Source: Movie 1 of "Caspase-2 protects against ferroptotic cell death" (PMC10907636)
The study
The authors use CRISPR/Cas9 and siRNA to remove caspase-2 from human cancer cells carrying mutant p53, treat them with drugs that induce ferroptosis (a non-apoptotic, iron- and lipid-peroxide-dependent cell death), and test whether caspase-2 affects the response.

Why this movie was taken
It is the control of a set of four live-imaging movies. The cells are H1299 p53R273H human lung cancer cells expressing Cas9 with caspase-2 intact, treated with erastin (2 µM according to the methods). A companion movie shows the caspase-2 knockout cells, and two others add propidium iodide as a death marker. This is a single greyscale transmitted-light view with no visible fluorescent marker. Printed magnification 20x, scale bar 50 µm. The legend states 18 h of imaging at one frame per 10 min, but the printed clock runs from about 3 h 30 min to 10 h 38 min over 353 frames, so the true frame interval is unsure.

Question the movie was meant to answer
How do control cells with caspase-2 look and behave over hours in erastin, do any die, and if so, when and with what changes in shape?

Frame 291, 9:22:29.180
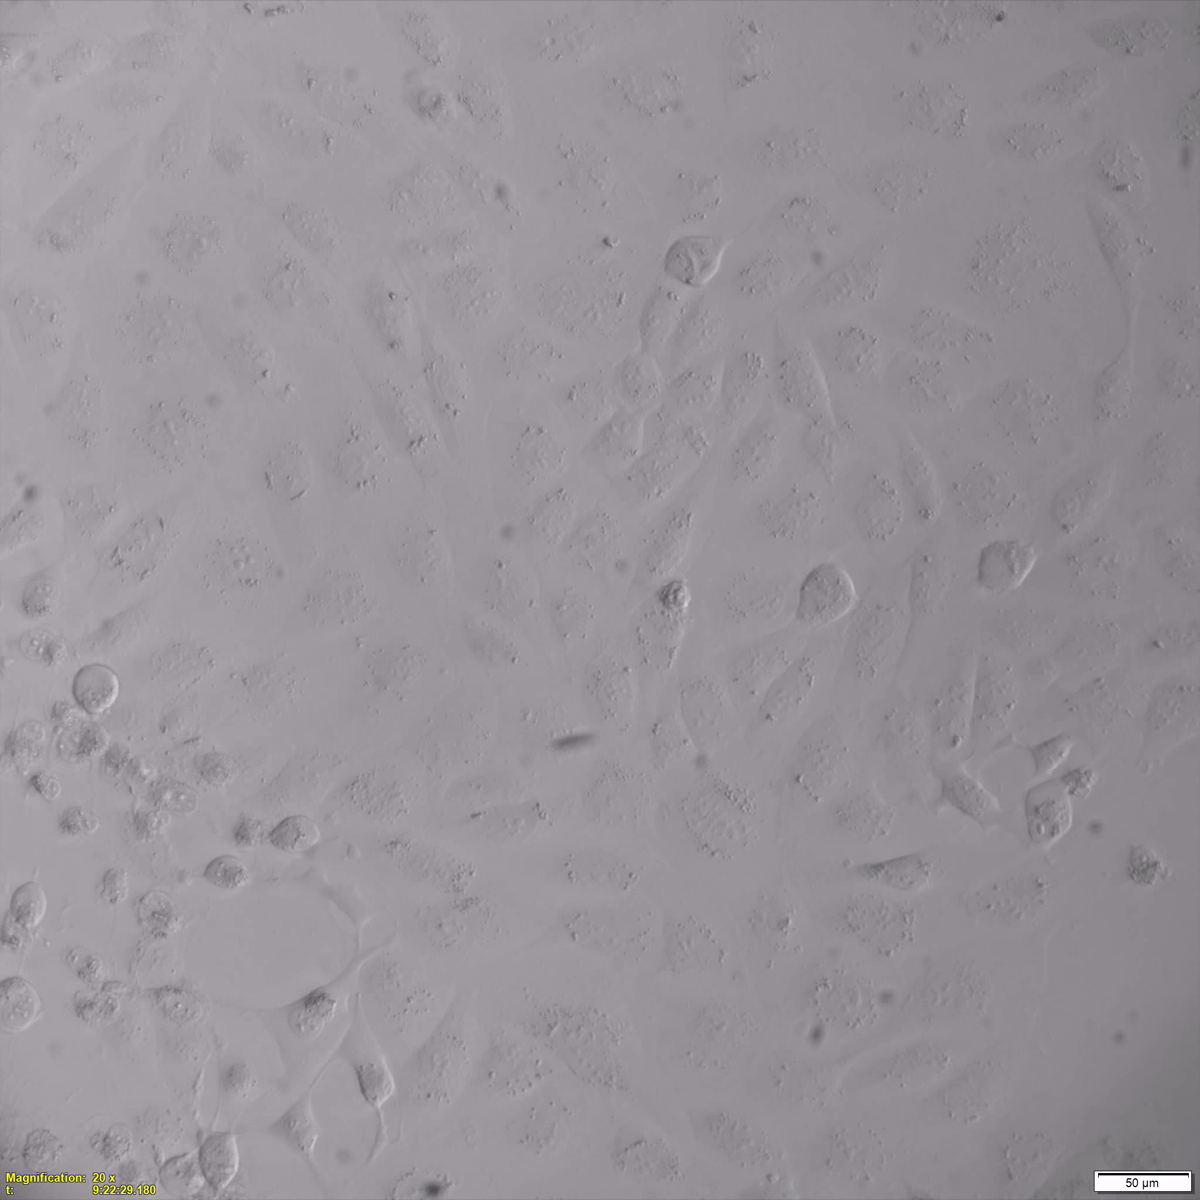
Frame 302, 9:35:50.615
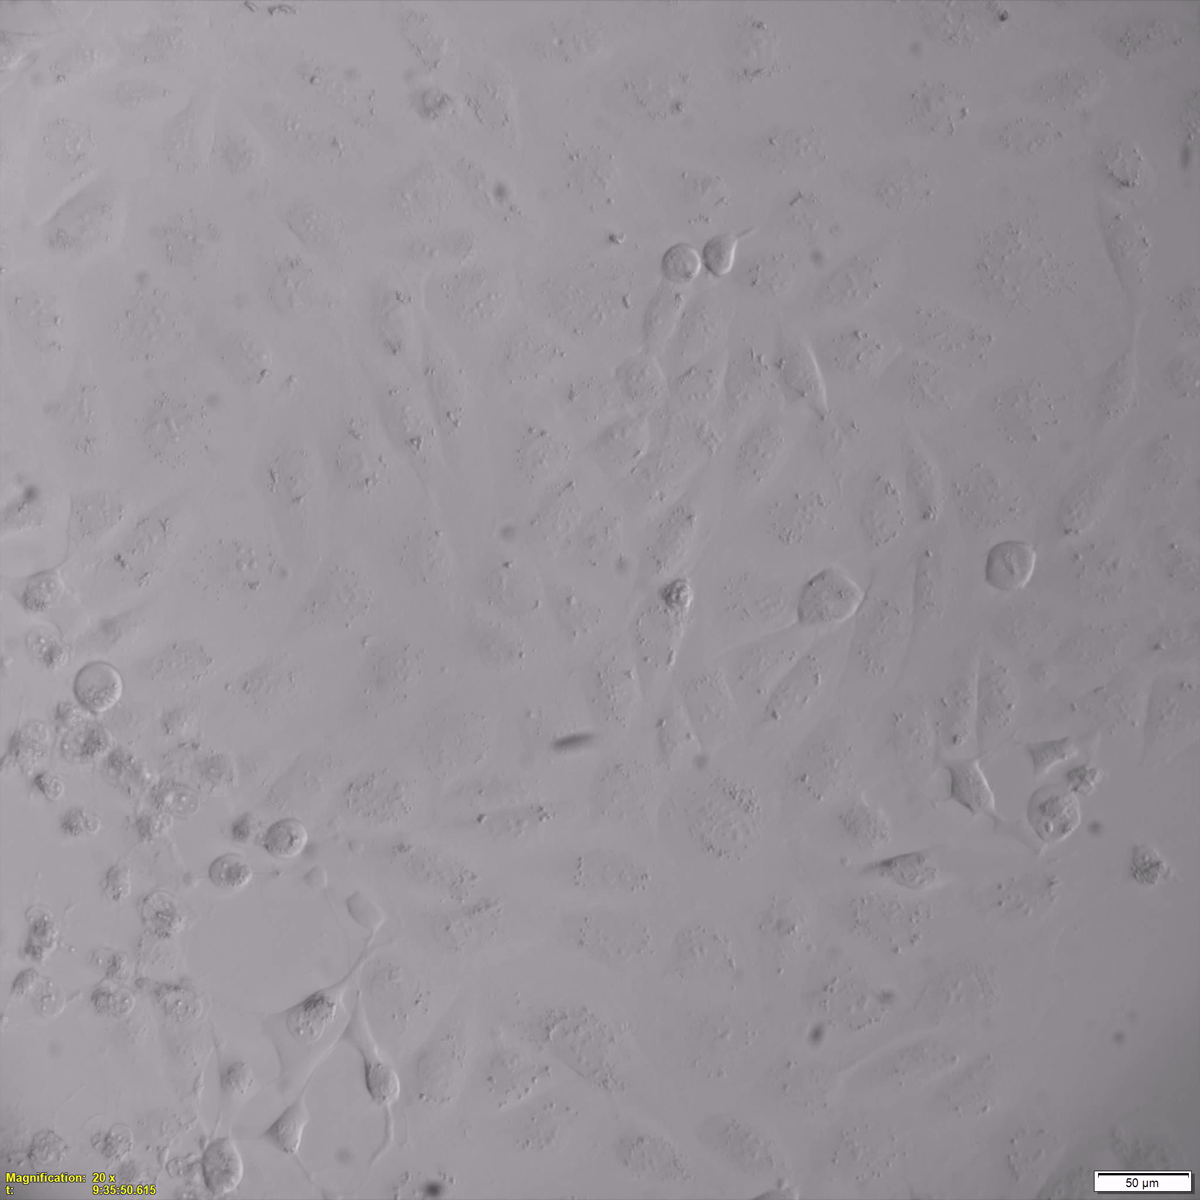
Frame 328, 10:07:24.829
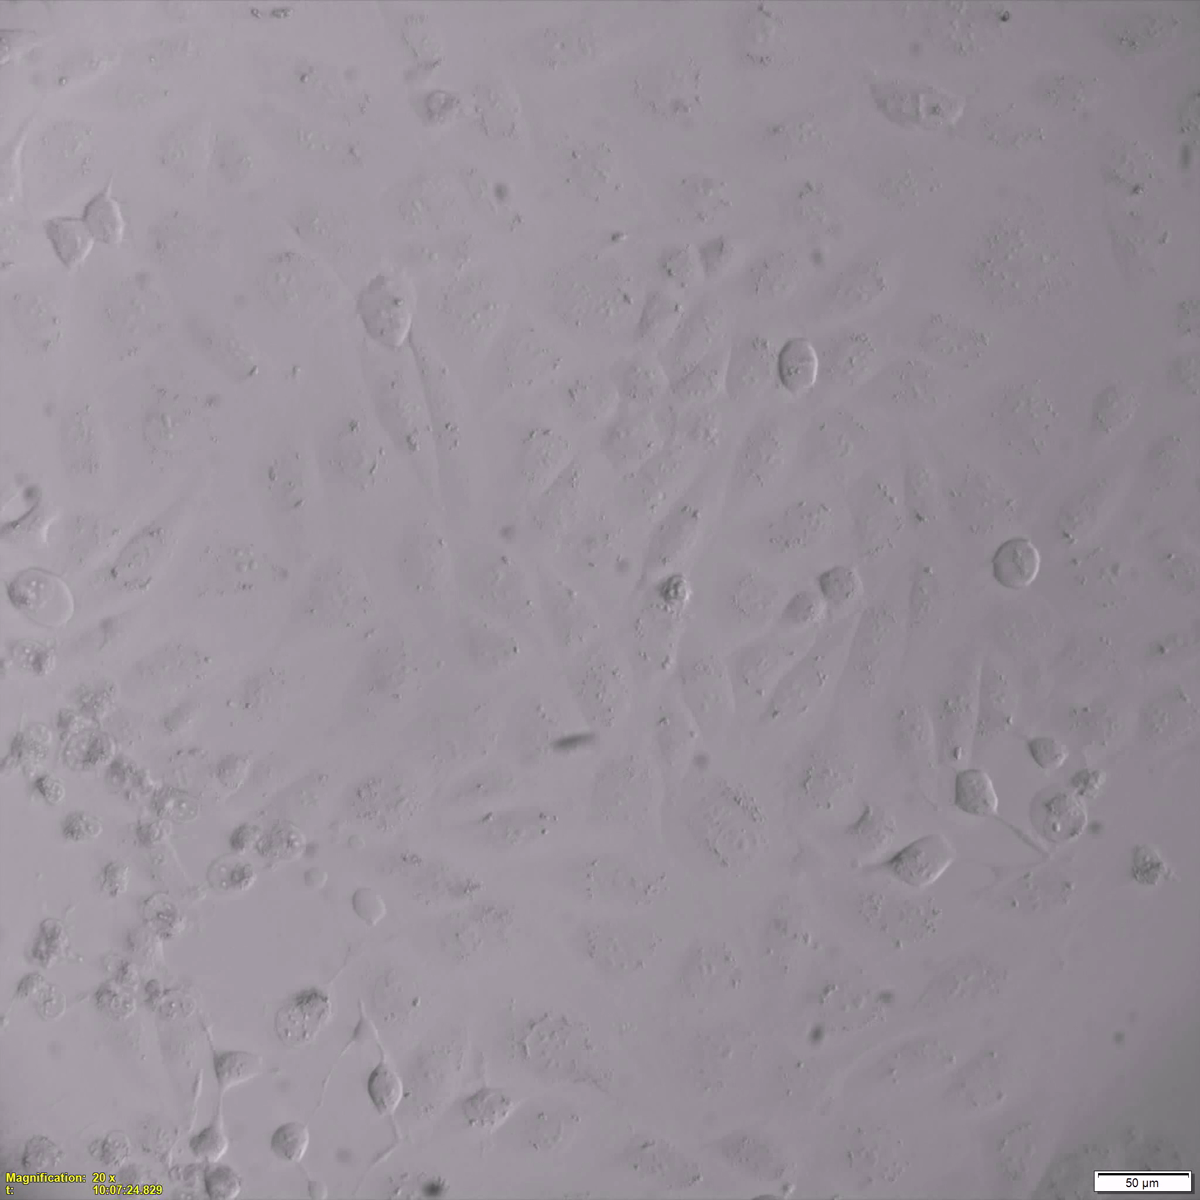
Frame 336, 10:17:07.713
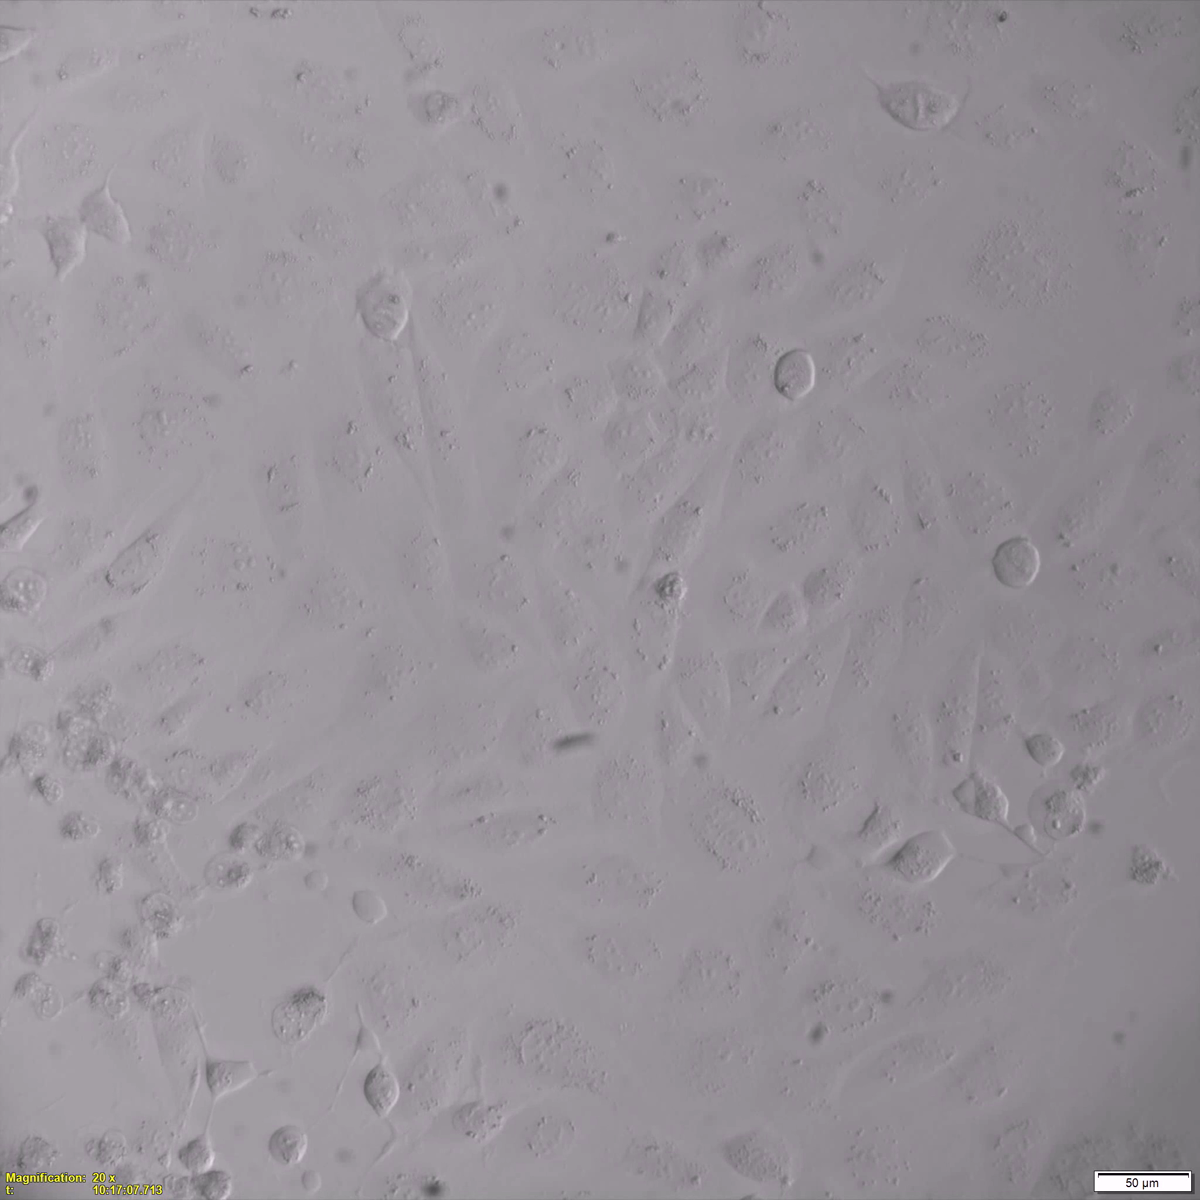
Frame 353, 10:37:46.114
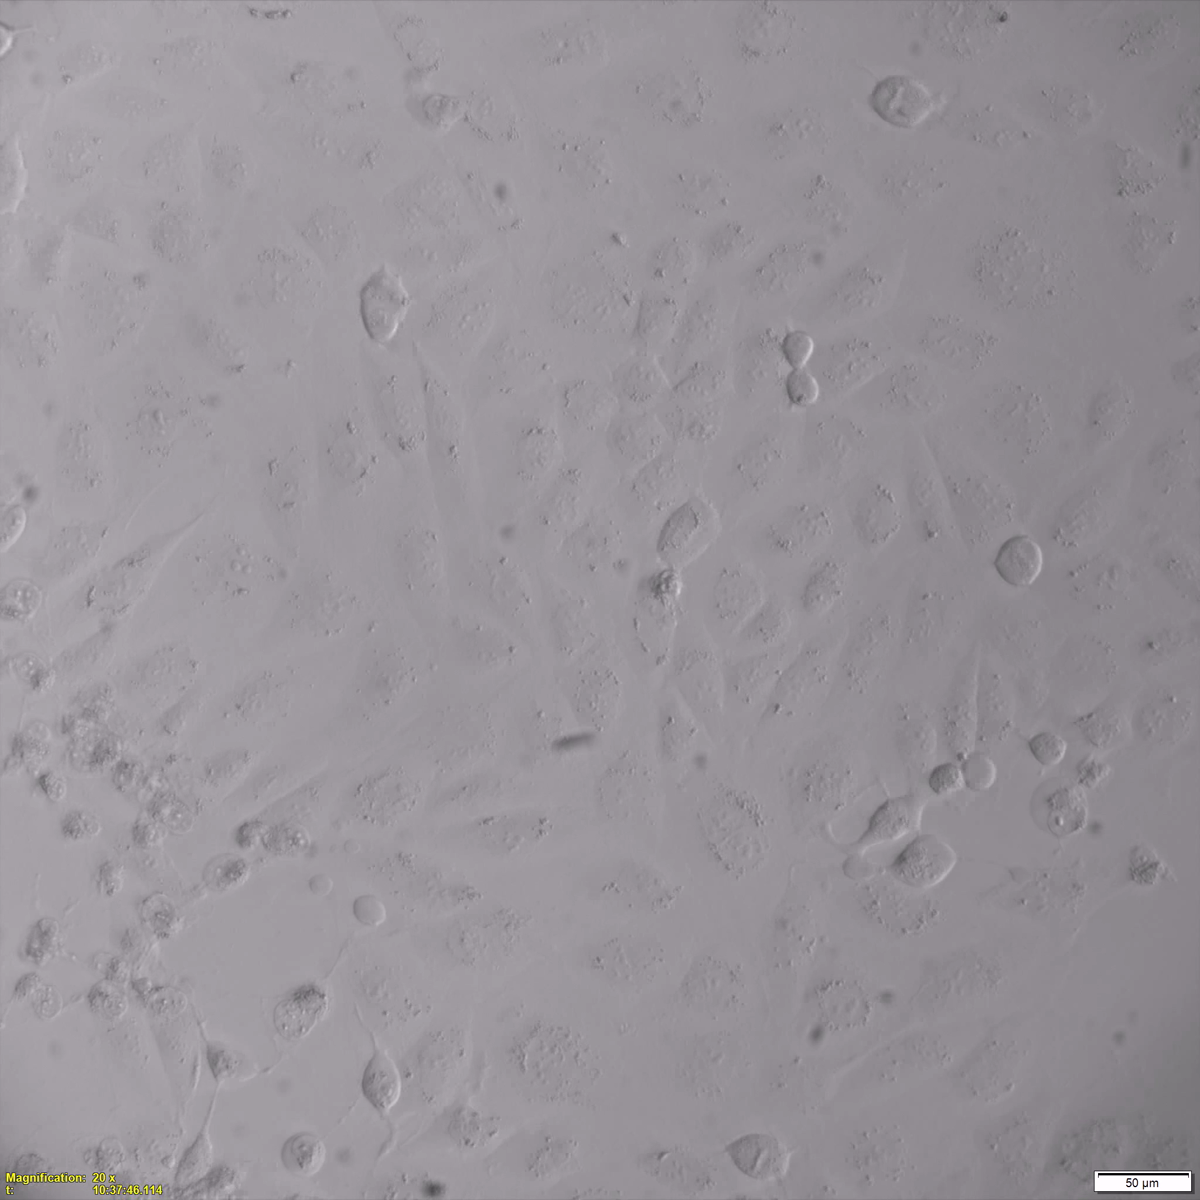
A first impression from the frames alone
Neighbouring cells appear to fail by two different modes: violent blebbing and steady ballooning. Seen: the tailed cell throws up and loses round lobes for about 20 minutes, loses its tail and moves about as a dark granular body, while the adjacent sphere keeps one smooth envelope. Earlier probable deaths did not bleb like this. Established: repeated blebbing needs a contractile cortex and is common in apoptosis, but ferroptotic cells can also bleb before ballooning. Inference: a minority may die by a caspase-driven or mixed route in erastin, which matters in a caspase-2 study.

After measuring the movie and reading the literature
A rare blebbing route into ballooning or collapse
One erastin-treated cell throws out giant moving bubbles while 12 of 12 other deaths followed in the same movie did not, and in the companion movie, without caspase-2, four cells with such bubbles went on to balloon, flatten or collapse, so a blebbing minority is real but nothing ties it to caspases.

What cannot be tested comes first. The tailed cell's fate is not filmed, no filmed cell carries a caspase or lipid-peroxide marker at usable speed, and there is no inhibitor or vehicle movie. Mechanism is therefore inference.

Erastin kills by ferroptosis, in which cells usually round, swell and burst. The first reader saw a tailed cell blebbing violently beside a smooth swollen sphere and suspected two death modes, one perhaps caspase-driven.

The contrast is real. The tailed cell was flat at frame 276, retracted by about 328 and put out lobes from 331-334 until the movie stops at 353, about 25 minutes by the printed clock. It lost its tail between 347 and 348 and jumped about 21 µm. One clear lobe, about as large as the dark body, then swept round it. The sphere never blebbed at 282-305 and was already round by about frame 300, 37 minutes before its neighbour blebbed, so the two are seen at different stages.

Is the blebbing unusual? Yes. Of 12 other deaths or balloonings followed in this movie, 0 showed giant lobes. The tailed cell is 1 of 13. That supports a minority morphology and speaks against blebbing as a normal stage.

Is it a caspase-2 death? The knockout movie argues not. Four cells there carry giant lobes: 2 of 4 end as balloons, one of them a tailed cell with a circling lobe that froze after about 40 minutes; 1 of 4 ends as a flattened granular remnant in a crowded group; 1 of 4 is a smooth sphere that throws a lobe and collapses within about six frames. These ends resemble those of the non-blebbing deaths. One further knockout cell looks apoptosis-like, with many small blebs and compaction but no balloon. It differs from the tailed cell and also lacks caspase-2. A control cell in Movie 3 blebs around division and appears to respread, so blebbing alone does not prove death.

The paper reports ballooning and bursting and cites these movies; blebbing was not found in its text, Fig. 2 or Supplementary Fig. S2. Its ferrostatin-1 rescue and weak QVD effect favour ferroptosis in the population, at another dose and time, and cannot exclude a minority. Blebs followed by balloons and a single swelling bleb before breakdown are already published for ferroptosis.

Conclusion: observation confirmed; interpretation partly supported. A rare blebbing form exists, but a distinct or caspase-driven mode is not shown. A blebbing variant leading to the same ends without caspase-2 is most likely (about 60%); apoptosis of the tailed cell remains possible (about 25%). What is new is descriptive: repeated, body-sized, sometimes circling lobes in five cells.

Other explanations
1. Apoptosis or a mixed caspase route in the tailed cell (about 25%). For: repeated lobes, tail loss, dark condensed body, and rarity (1 of 13 in Movie 1). Against: lobes are few and body-sized. One Movie 2 cell at (1010,1055), 1 of 1 found, shows an apoptosis-like form: smooth until 228, many small (about 5 µm, by eye) blebs at 232-260, then a compact dark body to 350 with no balloon; it is CASP2-/-, so even that form does not need caspase-2. QVD had little effect on viability, but a bulk assay cannot exclude a minority.
2. Reversible blebbing of a detaching living cell (about 12%). For: no death marker, movie ends; one Movie 3 cell blebs after a metaphase-like stage (frame 10) and appears to respread by 17-19. Against: the tailed cell came from a retracting flat cell, not from mitosis, and the lobed Movie 2 cells ended inert or collapsed.
3. Artefact of focus, splice or compression (about 3%). Against: stable neighbours, continuous frames, a coherent lobe over several frames; compression blocks are present but finer than the lobes.

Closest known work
Nearest: PMC10987646 (passages read): states ferroptotic cells show membrane blebbing and ballooning; wild-type and Ninj1-/- macrophages form blebs then larger balloons, lost at rupture. Same: blebs, then balloon. Differs: mouse macrophages, other inducers.
PMC8167089 (passages read): erastin or RSL3 causes rounding and 'a single swelling bleb' before membrane breakdown; rounding and breakdown are blocked by ferrostatin-1 but not zVAD. Differs: other cell lines; no repeated or circling lobes in the passages read.
PMC8007748 (passages read): ferroptosis spreading to neighbours; only context for clustered deaths.
PMC12837571 and PMC5777762 (search openings only): erastin death shifted to apoptosis in glioma cells; ferroptosis-apoptosis crosstalk with TRAIL.
Left as new: body-sized lobes that repeat and circle for 20-40 min in a few H1299 cells before balloon or collapse, seen also without caspase-2. That is descriptive only.

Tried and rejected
The stronger claim that blebbing and ballooning are two stages of one usual route was dropped after the count: 0 of 12 other Movie 1 deaths showed giant lobes. Random sampling of 12 of 81 Movie 2 remnants gave 0 lobed windows but mostly missed the moment of death, so it gives no usable frequency. Gradient segmentation of cell area was too noisy. Circle fitting worked for isolated lobes but not for small or overlapping blebs. The first motion-detector run gave no output and was rerun at lower resolution; many hits are divisions or frame-edge movement. PI timing was not usable because Movies 3-4 have slow frames. Searches for circling blebs in ferroptosis returned nothing relevant, weak evidence for absence.

